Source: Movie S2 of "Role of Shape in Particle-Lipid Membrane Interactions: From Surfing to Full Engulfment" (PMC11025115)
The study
The authors use a cell-free model of particle uptake. Giant unilamellar vesicles of DOPC lipid are mixed with micrometre-sized SU-8 polymer rods of different curvature, length and tip shape. A non-adsorbing polymer, polyacrylamide, creates a tunable attraction between rod and membrane (depletion). There are no living cells.

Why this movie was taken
It belongs to the part on high-tension vesicles and shows rods with round tips in contact with the membrane. Images are composite fluorescence plus bright field, shown in grey. A small fraction of rhodamine-labelled lipid makes the membrane bright; the rods are not fluorescent and are seen by bright field. Two panels show two separate vesicles, each with a rod at its edge. The matching figure uses one curved and one straight rod; which panel is which is not labelled. The polymer concentration for this movie is not stated. The printed clock runs from 0.0 to 40.0 s. Scale bars 10 µm.

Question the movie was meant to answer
How do the position and orientation of each rod relative to the membrane behave over time, and does the vesicle outline change?

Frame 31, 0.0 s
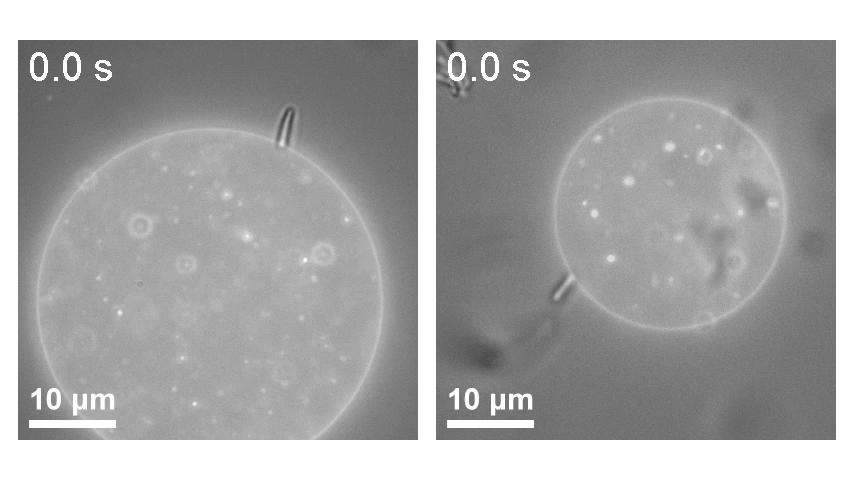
This cell-free system reduces particle uptake to a DOPC bilayer, a rigid SU-8 rod and the attraction between them. The polyacrylamide does not adsorb, so its coils are excluded from the thin gap between rod and membrane, and the osmotic imbalance pushes the two surfaces together. Wrapping pays off only if this gain in adhesion exceeds the cost of bending the bilayer and of drawing in area against its tension. Real cells can add receptors and an actin cortex; here only membrane mechanics and Brownian motion operate. The experiment asks whether a round-tipped rod on a tense membrane stays at its contact site, how it tilts, and whether it deforms the vesicle.

At the start, both vesicles (roughly 40 and 27 µm across) have smooth, near-circular rhodamine-lipid contours without visible undulations, as expected under high tension. Each carries a rod meeting the membrane end-on, with most of its length outside and its axis steeply inclined to the surface. The rod on the larger vesicle looks slightly bent, so it may be the curved one. No lipid sleeve runs along either shaft and no clear dent surrounds either contact, so any wrapping is probably confined to the tip. One frame cannot separate stable adhesion from passing contact.

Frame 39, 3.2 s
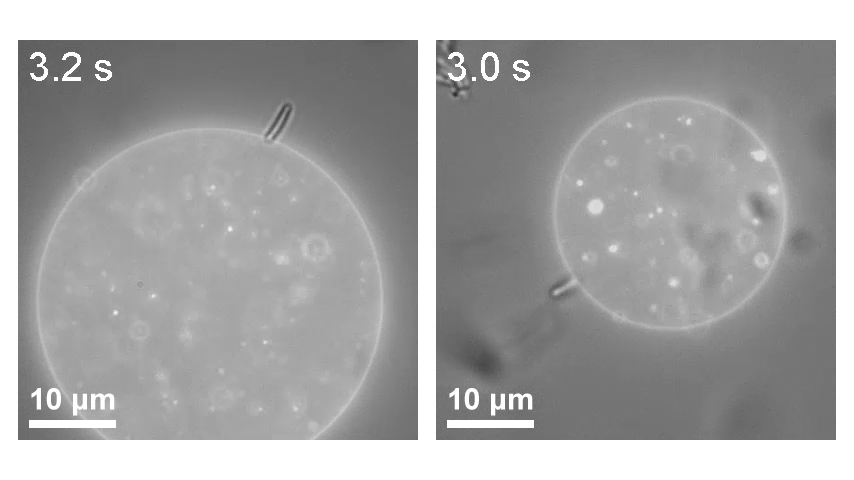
Both rods stay attached by one end while their shafts swing, so the contact acts like a mobile hinge. On the larger vesicle, the rod rocks through the local membrane normal, from roughly 10° on one side to a similar tilt on the other, and its foot ends about 1.4 µm along the contour. Most of that shift comes late in the interval. The rod on the smaller vesicle swings from about 20° off the normal to nearly perpendicular, while its foot moves by less than about half a micrometre.

Thermal motion probably drives this, as depletion attraction presses the surfaces together without bonding the rod to particular lipids, and the fluid DOPC bilayer lets the tip slide. Slow flow could contribute. Persistence over 3 s makes a chance passing contact less likely, but does not prove tip wrapping. Both vesicle outlines remain smooth and round, with no resolvable dent or inward progress, consistent with tension opposing deeper wrapping.

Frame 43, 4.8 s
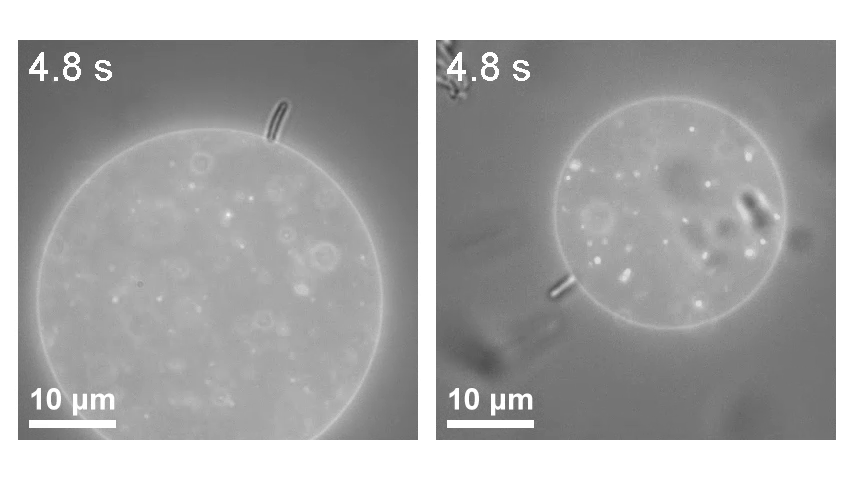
Both rods remain hinged to the membrane by one end and keep swinging without getting any deeper, as expected for a shallow energy minimum explored by thermal motion. On the larger vesicle, the rod swings from about 10° on one side of the local normal to slightly past it on the other by 4.0 s, then returns to nearly normal. Its foot slides along the bilayer by about half a micrometre and partly back, so the earlier displacement has not become steady drift. Its shaft now looks clearly bowed, strengthening its identification as the curved rod; the rod has probably turned about its long axis, bringing the bend into the image plane.

The rod on the smaller vesicle changes less, shifting by about 10° toward the normal with its foot nearly fixed. Near-normal postures would suit a rounded tip seated symmetrically on the membrane, but two rods cannot establish a preferred angle. Neither contour dents or changes size, so tension probably still limits wrapping to, at most, the tip.

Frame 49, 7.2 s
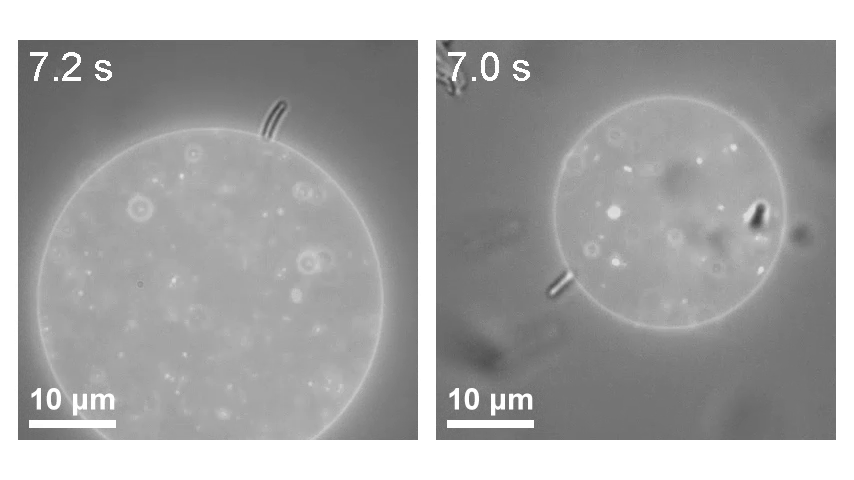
Both rods keep their end-on contact and keep rocking, with no net progress toward wrapping. The curved rod on the larger vesicle goes from nearly normal to a lean of just under 10°, mainly because its foot slides about half a micrometre along the bilayer while its outer end barely moves. Tip sliding and tilting are therefore coupled, as expected for a rigid body held by a laterally mobile contact.

The rod on the smaller vesicle stays near the local normal until about 6.2 s, then swings to roughly 15° off it by 7.0 s, with little foot displacement. This weakens any idea that it was settling perpendicular; it is more likely exploring a broad orientational minimum.

A defocused particle, probably another rod, turns by several tens of degrees within the smaller vesicle's outline, but its depth and any membrane contact are unclear. Both contours stay round and undented, still consistent with tension resisting deeper wrapping.

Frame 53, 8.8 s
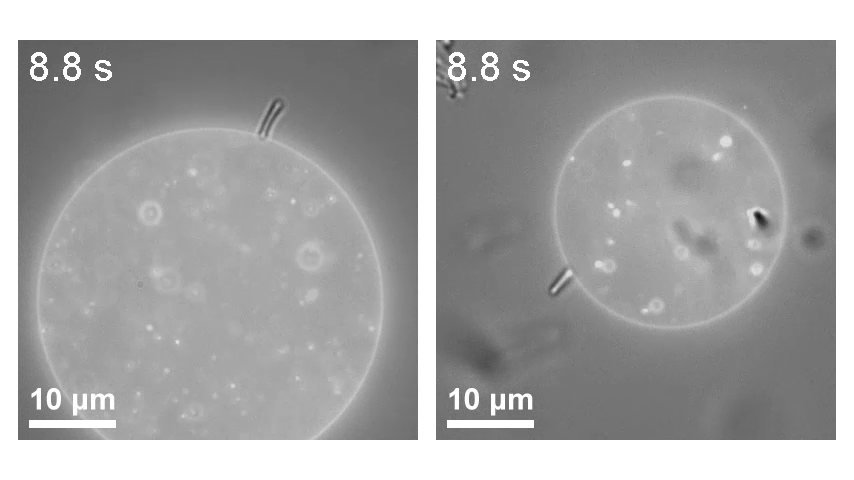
Both rods remain held at one end while thermal motion explores a wider range of tilts, with no progress toward wrapping. On the larger vesicle, the curved rod crosses to about 10° on one side of the local normal by 7.6 s, swings to about 20° on the other by 8.4 s, then partly returns. Its foot slides roughly 1 µm along the contour during the main swing, against the lean of the shaft. This refines the hinge picture: the rod seems to turn about a point along its shaft, as expected if drag on the shaft outweighs contact friction. About 30° in under a second is plausible for Brownian rotation of a 4 µm rod in a fluid not much more viscous than water.

The other rod leans further, to about 25° near 8.0 s, then eases to about 20°, with its foot nearly still. Both recover without lying down, so end contact tolerates broad tilting. Neither contour dents, consistent with tension still opposing wrapping beyond the tip.

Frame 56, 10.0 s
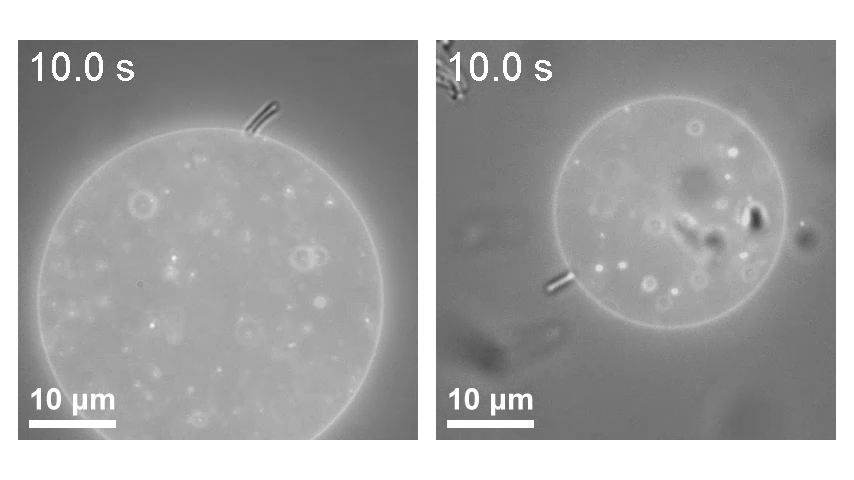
The tip contact on the larger vesicle now survives the widest tilt so far, so end-on attachment does not require the rod to stand near the normal. The curved rod tips from under 10° to about 25° by 9.2 s and roughly 45° by 9.6 s (end-to-end), then recovers to about 30°. During the lean, its foot slides about 1.5 µm along the contour in the opposite direction, again suggesting rotation about a point on the shaft. The foot then barely moves during recovery, so sliding and tilting are only partly coupled. The rod leans toward its concave side without its shaft settling on the membrane. A rounded tip probably keeps a similar adhesive contact as it rolls, making tilt cheap.

The rod on the smaller vesicle stays near 20° until 9.0 s, then returns almost to the normal by 10.0 s, its foot shifting under half a micrometre. That fits reversible thermal fluctuation. Both outlines remain round, with no resolvable deepening of either contact.

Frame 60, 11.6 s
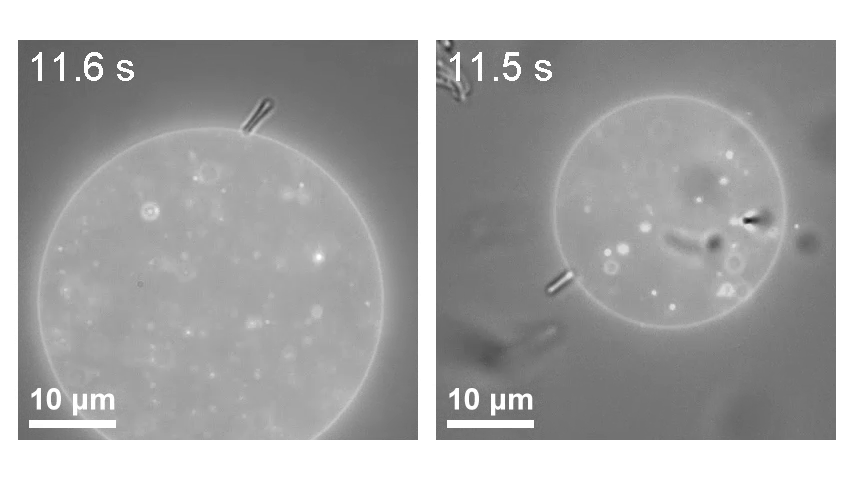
Both rods stay tip-bound and keep fluctuating, and neither contact goes deeper. On the larger vesicle, the curved rod first leans again, to about 40° off the local normal at 10.4 s, before easing to just under 30° by 11.6 s, so its previous recovery was only partial. Its foot shifts by about 0.4 µm, a little over a quarter of the slip during the first big lean, so this second lean and recovery are mostly pivoting. The rod also looks straighter by 11.6 s, so it has probably rolled about its long axis, turning its bend out of the image plane. A rounded tip held by non-specific depletion attraction should permit such spin as well as tilt.

The rod on the smaller vesicle passes through the normal, moving about 10° in all, with its foot almost fixed.

A defocused dark particle within that vesicle's outline turns by about 80° by 11.0 s with little translation. It may be another rod held by one end above or below focus, but free rotation is not excluded. Both contours remain round and undented.

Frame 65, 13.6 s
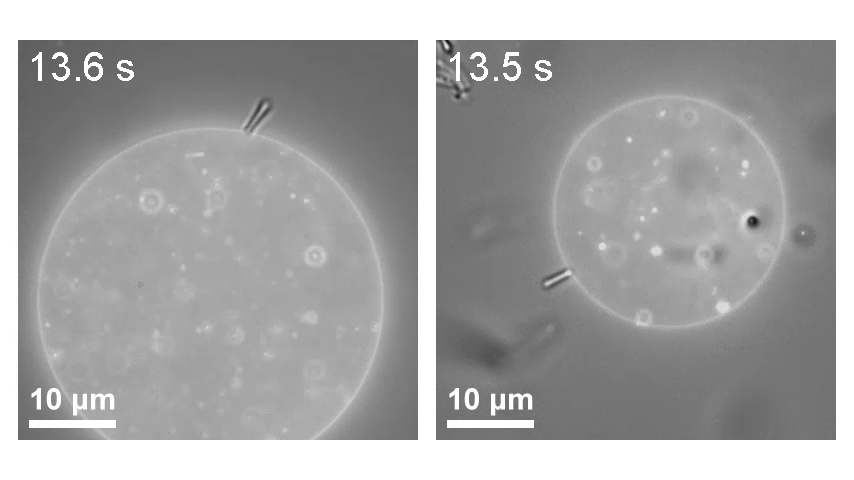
Both rods stay tethered at the tip and jitter about their contacts, with no net move toward lying down or deeper wrapping. On the larger vesicle, the curved rod's projected lean alternates between about 25° and just under 10° off the local normal, ending near 20°. Its foot stays within about 0.4 µm, so this is almost pure pivoting. These reversals suggest that the preceding recovery was part of a fluctuation, not a relaxation toward the normal. Between 12.0 and 13.2 s its profile shortens from about 4.3 to 3.5 µm and its outer end blurs, so the rod probably also leans some 35° out of the image plane. By 12.4 to 12.8 s its bow faces the opposite way from the one seen before 11.6 s. The rod has therefore probably spun by about half a turn on its tip, as a fluid, non-specific contact would allow.

The other rod swings through the normal, ending about 10° beyond it with its foot nearly fixed.

Near the opposite edge of that vesicle, a dark elongated particle pivots about one nearly stationary end, then shrinks to a compact spot, probably a rod turning end-on to the viewer. One-ended attachment would fit, but its depth is unknown. Both contours stay round and undented.

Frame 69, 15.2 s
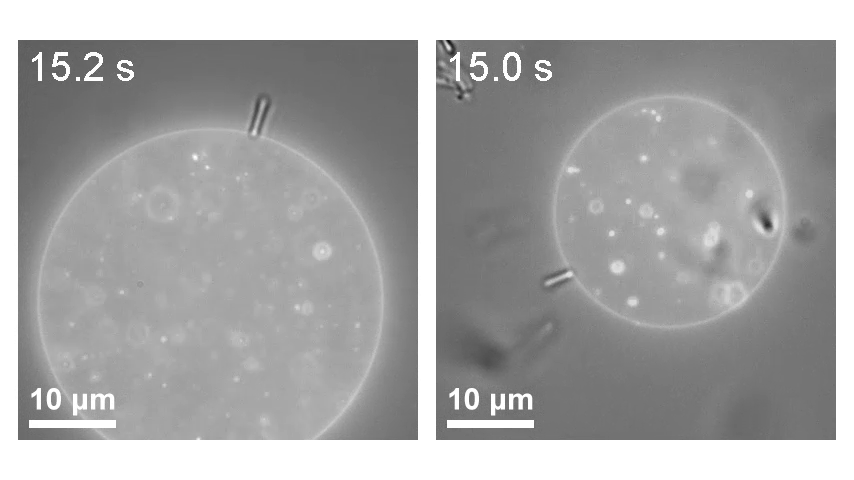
The tip contact on the larger vesicle still slides as well as pivots, so the earlier pivot-only spell was not the rod becoming pinned. The curved rod swings from about 20° off the local normal to nearly upright by 14.4 s, then stays within about 5° of it until 15.2 s. Its foot slips roughly 0.7 µm along the contour, mostly before 14.4 s, while its outer end moves slightly the other way. This again fits thermal rotation about a point on the shaft, with a fluid bilayer offering little resistance at the tip. The bend is briefly clear at 14.4 s, then less obvious, so the rod probably also rolls.

The other rod holds about 10° beyond the normal with its foot nearly fixed. Opposite it, the compact dark spot lengthens again, supporting a rod tilting into and out of end-on view. Neither contact deepens and both contours stay round, so upright posture alone brings no resolvable wrapping.

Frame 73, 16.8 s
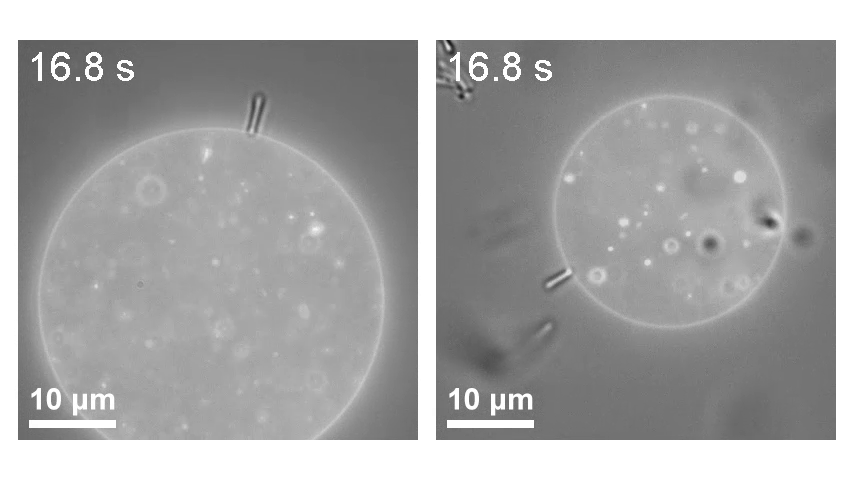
Both rods stay tip-bound and rock within shallow tilts, and neither contact moves toward deeper wrapping. On the larger vesicle, the curved rod leans from near the local normal to just over 10° off it by 16.0 s, then returns to within a few degrees by 16.8 s. Its foot slides about half a micrometre against the lean and then back, so this time sliding and tilting reverse together, again like thermal turning about a point on the shaft.

The other rod leaves its tilt of about 10°, crosses the normal near 16.0 s, reaches about 10° on the opposite side by 16.2 s and is nearly normal at 16.8 s. Its foot moves less than about half a micrometre, so the earlier hold was a pause, not a preferred angle.

Within that vesicle's outline, a blurred dark particle contracts to a round spot, probably a rod turning end-on; its depth and any contact remain unknown. Both contours stay round and undented.

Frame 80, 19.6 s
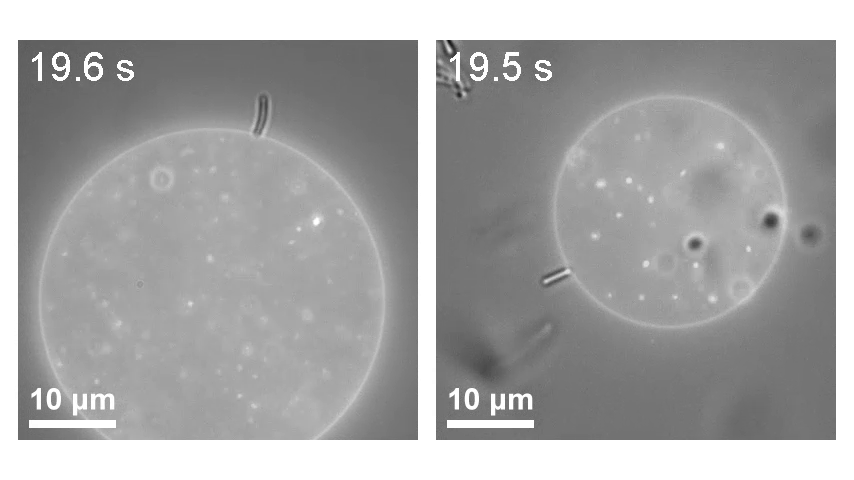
Both tip contacts continue to act as mobile hinges, and neither leads to deeper wrapping. On the larger vesicle, the curved rod stays within about 10° of the local normal: it leans slightly past it at 18.4 s, reaches its largest lean on the other side by 19.2 s, then partly recovers to about 5°. Its foot ends roughly 0.6 µm further along the bilayer, mostly after 18.4 s. Over the same period the bow becomes pronounced, so the rod has probably rolled about its long axis while tilting and sliding. Non-specific depletion attraction at a rounded tip would leave all three motions nearly free.

The other rod rocks to either side of the normal, reaches about 15° by 19.0 s and eases to about 10°, its foot nearly fixed. Within that vesicle's outline, two defocused particles again alternate between elongated and compact profiles, consistent with turning rods of unknown depth. Both contours stay round and undented, as expected if tension penalises further engulfment.

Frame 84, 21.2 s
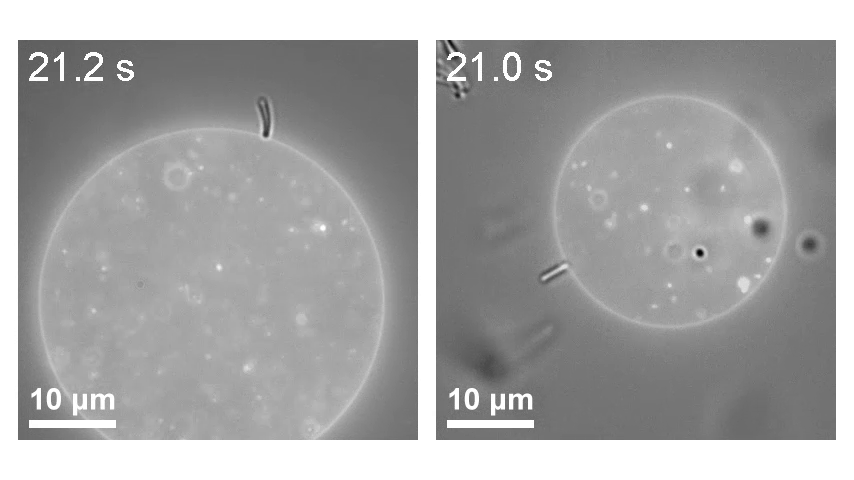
Both rods remain tip-bound, and the contact on the smaller vesicle now shows that it can slide as well as pivot. There, the rod swings from about 10° on one side of the local normal to a similar tilt on the other by 20.2 s, then eases to about 5° by 21.0 s. Its foot slips about 0.6 µm along the bilayer, mostly during the fast swing and against the lean, and does not return. Its usually near-fixed foot therefore probably reflected small fluctuations, not pinning, and both rods seem to turn about a point on the shaft.

On the larger vesicle, the curved rod goes from near the normal to over 20° in steps, leaning toward its concave side. Its foot slides about 1 µm the opposite way while the outer end hardly moves.

Neither contact deepens and both contours stay round, so tip mobility is not a sign of progressive wrapping; tension probably still opposes it.

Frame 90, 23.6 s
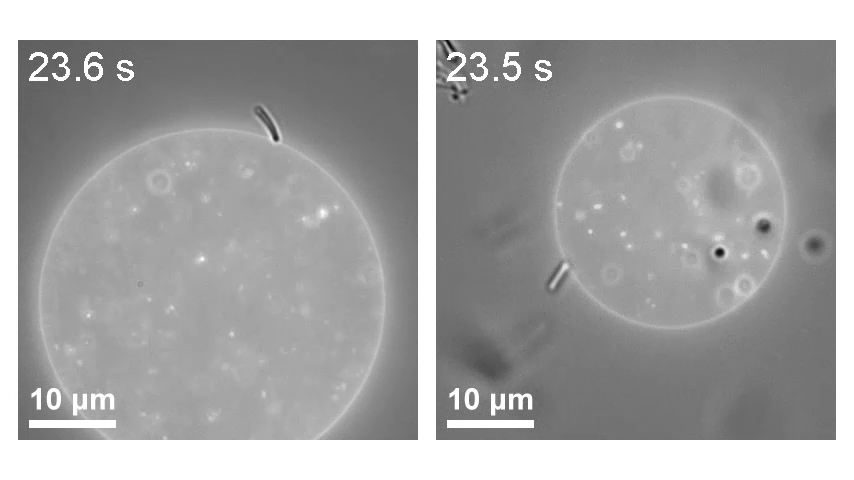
Both rods now reach their widest tilts so far, yet stay tip-bound without lying flat or wrapping deeper. The curved rod leans progressively from about 20° off the local normal to about 55° by 23.2 s, easing only slightly by 23.6 s. Its foot slides about 1.2 µm against the lean until 22.8 s; after that, tilting is mostly pivoting. The rod's concave side faces the vesicle. Side-on adhesion there could offer a larger contact area, but the outer end remains over 2 µm clear of the membrane. This slower lean could be a long thermal excursion or an early approach to lying down; one interval cannot distinguish them.

On the smaller vesicle, the rod swings from near the normal to roughly 40° by 23.0 s, then recovers to about 30°. Its foot slides roughly half a micrometre against the lean, mostly by 22.0 s, so this contact too combines sliding with tilting. Within that outline, a defocused particle briefly elongates and becomes compact again, probably turning. Both contours stay round and undented, so even large tilts draw in no resolvable membrane.

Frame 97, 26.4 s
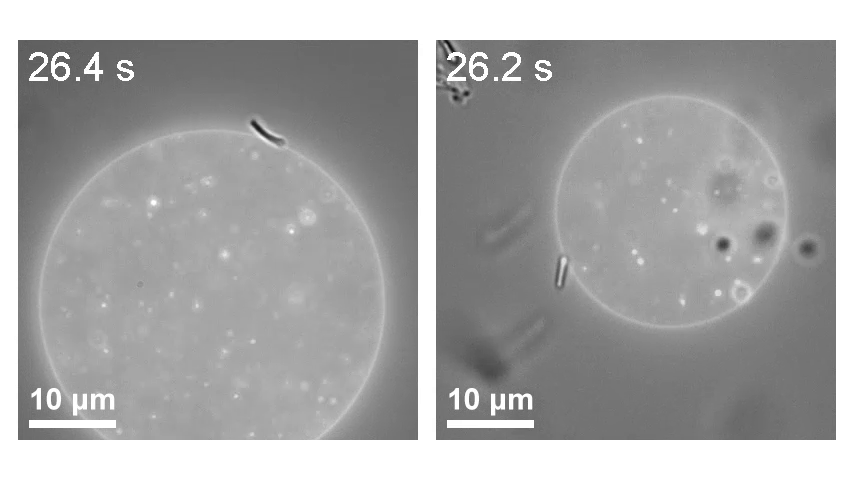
The curved rod is probably now passing from tip contact towards side-on contact, which favours the lying-down reading left open at 23.6 s. It stays about 50 to 55° off the local normal until 25.6 s, then falls to about 75° end to end by 26.4 s. Its foot slides against the lean by about 0.8 µm over the whole interval. The bow faces the vesicle at 23.6 s, is nearly lost at 24.0 s and has reversed by 24.4 s. The rod has therefore probably rolled half a turn about its long axis in under a second, and now turns its convex side to the membrane. Its lower half runs close to the contour, while the outer end remains about 1.5 µm clear. A convex flank lets contact pass smoothly from tip to shaft, increasing depletion overlap with little membrane bending, but thermal return remains possible.

The other rod holds near 30° until 24.8 s, then leans to almost 60° by 26.0 s, its foot sliding roughly 0.7 µm. It still touches only at its tip. Both contours stay round and undented, so reorientation proceeds without resolvable wrapping.

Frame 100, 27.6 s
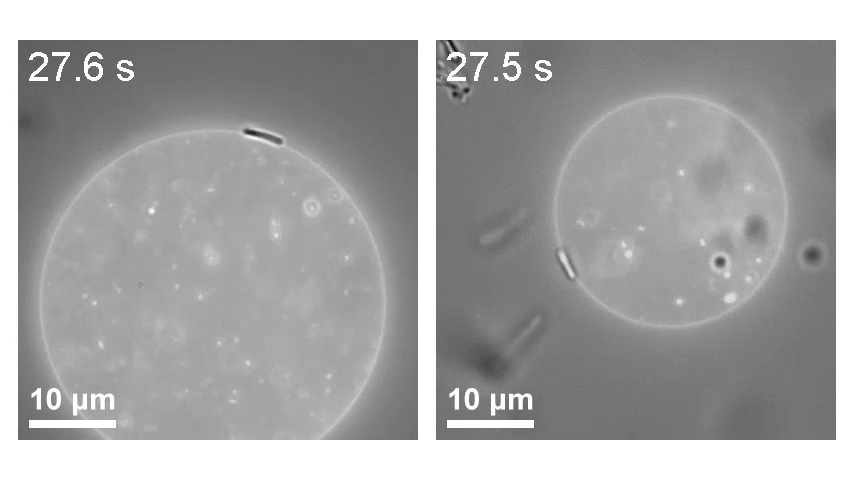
Both rods now go from tip contact to lying along the membrane, completing the transition that looked possible at 26.4 s. On the larger vesicle, the curved rod keeps its convex side to the bilayer and its outer end over 1 µm clear until 27.2 s, then brings both ends to the contour by 27.6 s. Its bow nearly vanishes in that same step, so it has probably rolled about its long axis. That revises my view of the convex flank: it eased contact onto the shaft, but probably also kept the ends apart from the membrane until the roll.

The other rod stays tip-bound with its outer end about 2 µm out until 26.8 s, then lies tangent by 27.5 s as its foot slides roughly half a micrometre against the fall. The final step turns it by almost 30°, whereas its usual change over the same time while tip-bound was under 10°. Thermal tilting therefore probably brought the shaft within depletion range, and adhesion along the longer contact then pulled the rod down. This fits theory for hard elongated particles, in which weak adhesion binds the gently curved flank first (PMC9933614 describes this side-on orientation for prolate vesicles).

Once down, the smaller vesicle's rod has its axis only about 0.2 µm outside the contour, less than its apparent half-width of nearly half a micrometre. It may thus be shallowly wrapped along its side, although optical fringes blur its edges. Both outlines stay round, consistent with tension resisting deeper engulfment.

